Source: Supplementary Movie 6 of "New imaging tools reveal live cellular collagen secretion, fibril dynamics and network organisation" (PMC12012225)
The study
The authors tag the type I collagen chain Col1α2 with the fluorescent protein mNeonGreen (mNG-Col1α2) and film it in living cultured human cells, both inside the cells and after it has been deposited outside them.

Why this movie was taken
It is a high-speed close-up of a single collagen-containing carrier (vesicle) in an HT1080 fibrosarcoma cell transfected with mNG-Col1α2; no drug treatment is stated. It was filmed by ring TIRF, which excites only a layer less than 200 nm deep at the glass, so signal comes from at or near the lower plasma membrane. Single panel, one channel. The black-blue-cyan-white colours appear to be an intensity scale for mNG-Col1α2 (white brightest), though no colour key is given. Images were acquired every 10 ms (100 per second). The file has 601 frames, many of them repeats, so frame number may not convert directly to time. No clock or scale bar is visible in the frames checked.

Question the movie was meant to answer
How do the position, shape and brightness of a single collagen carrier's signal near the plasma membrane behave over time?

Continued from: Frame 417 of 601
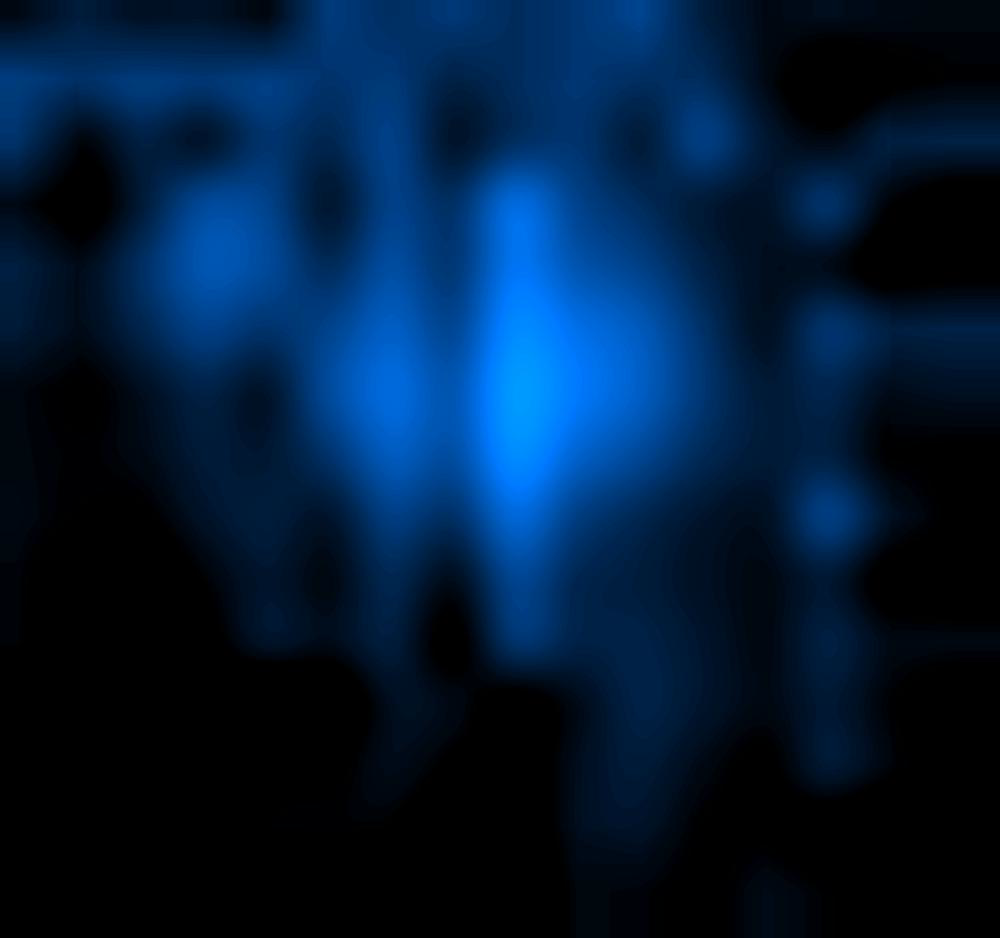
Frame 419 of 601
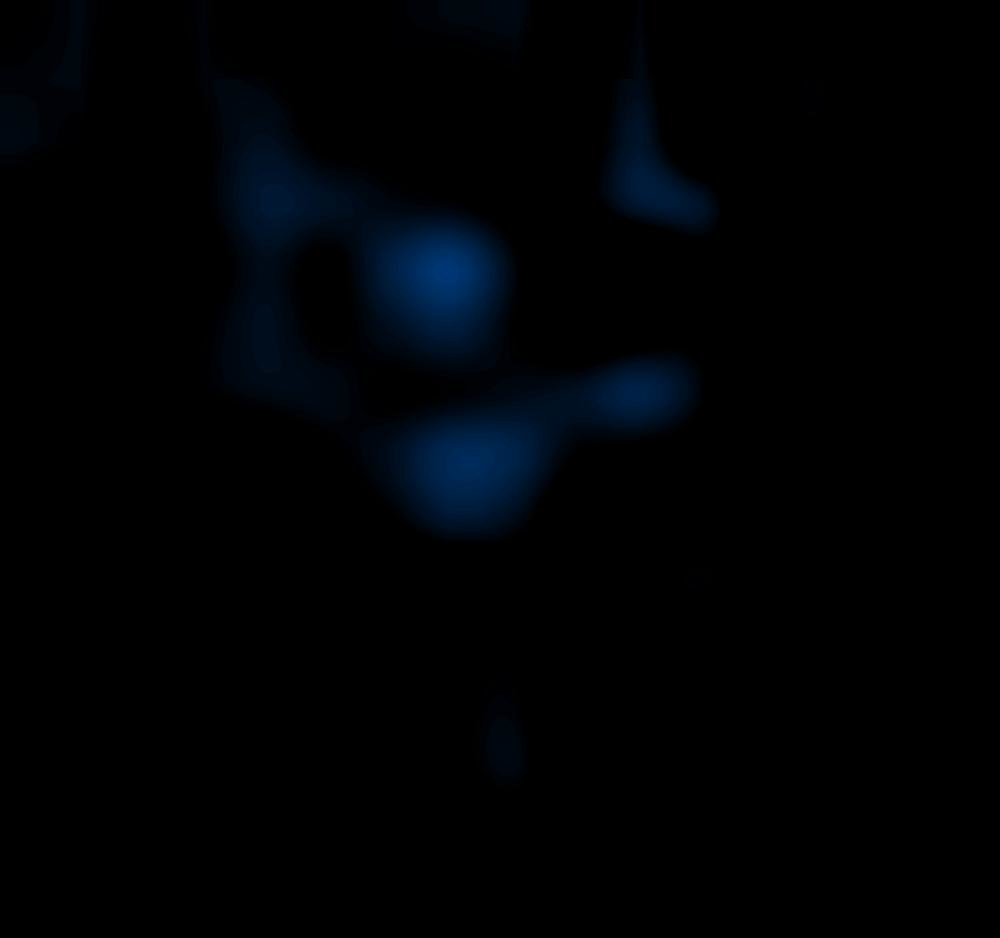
The carrier has now lost nearly all its tagged collagen signal, and the loss came in two stages: the compact core collapsed into a haze, then the haze itself thinned to a few dim patches holding less than a tenth of the displayed signal. No compact spot has returned so far, unlike the earlier reversible dips, so a brief bob or focus flicker is less likely. This order suits fusion, with procollagen escaping and spreading into the narrow space beneath the cell until it is too dilute to detect. If only 10–20 ms passed, diffusion could probably achieve that, whereas a motor at 1–2 µm/s could hardly pull the carrier out of the illuminated layer.

Fusion is still not proven. On arrival this same carrier leapt most of its own width between successive images, so a sudden non-motor hop away from the glass cannot be dismissed on speed alone; the wider haze argues against it. A failing exposure would also darken the field, and no second object is visible to show that the illumination continued. The remaining patches lie mostly around the centre of the carrier's former site; they may be leftover cargo or only noise. Continued darkness would rule out a brief interruption, but would not by itself separate release from withdrawal.

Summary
Procollagen normally folds in the endoplasmic reticulum, passes through the Golgi and leaves in membrane carriers, which release it by fusing with the plasma membrane. Here the patch of lower membrane in a fibrosarcoma cell is almost empty until about frame 55, when one mNG-Col1α2 carrier enters from an edge. It runs inward in growing steps, leaps about three-quarters of its visible width between frames 65 and 67, overshoots, and recoils by frame 77. From then until 415 it stays within a small area, hopping by up to about one-seventh of its width and repeatedly backtracking. An elastic tether or cortical actin cage probably held it, though neither is labelled. Its cargo stayed compact and its displayed signal showed almost no downward trend; brief dips (151, 205, 269, 313, 397) all reversed. At 417 the core had collapsed into a wider haze, at 419 only dim patches remained, and the field is black from 421 to the end at 601. The authors describe the movie as movement to the plasma membrane, a stationary phase, then fusion and release. The sequence suits that, but does not prove it. If each distinct image is 10 ms and fills two file frames, the carrier was visible for about 1.8 s.

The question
The movie answers this partly. Position is clearest: arrival and overshoot (55–77), then local hops and returns without a sustained run (77–415). Shape is mostly compact and roughly round; its changing corners, lobes and fringes show no stable cargo structure, and specks recur at fixed sites that do not follow the carrier. Brightness fluctuates reversibly, then collapses at 417–419 through a wider haze and never returns. Saturation hides the true peak intensity, so a flash or modest loss could be missed. With no scale or membrane marker, and nothing else in view to show that illumination continued, the movie cannot give true speeds or fully separate fusion from rapid withdrawal or an imaging failure.

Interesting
First, the carrier arrives too fast for ordinary motor transport if the spot is a few hundred nanometres wide, since secretory carriers in HeLa cells average about 1.2–1.7 µm/s (PMC7710357). It then recoils and becomes confined. Its wander falls unevenly from about 7% of its width early on to about 2% just before the loss. This could be capture followed by tightening docking. Confidence is high for the change in motion and low for docking. Tracking many raw-data carriers with labelled exocyst or actin, then perturbing each, would test it.

Second, its favoured axis of motion turns by roughly a right angle: mainly one way before about frame 223, and mainly across that afterwards, most plainly around 361–401. A reshaped actin pocket or a new tether could do this. Confidence is moderate for the change and low for the cause, because directional vibration or the image grid could contribute; fixed beads and labelled actin or microtubules would separate these.

Third, the signal collapses through a brief haze, with about half the displayed signal beyond the old rim at 417, without an obvious flash or lasting remnant. Rapid, near-complete emptying is possible, which would be notable for such long, stiff cargo. Confidence is high for lasting loss and moderate for release, since a faulty exposure or processing could create a haze. Unsaturated raw images, a second-colour carrier-membrane marker, a pH-sensitive fusion reporter and simultaneous widefield imaging would test it.

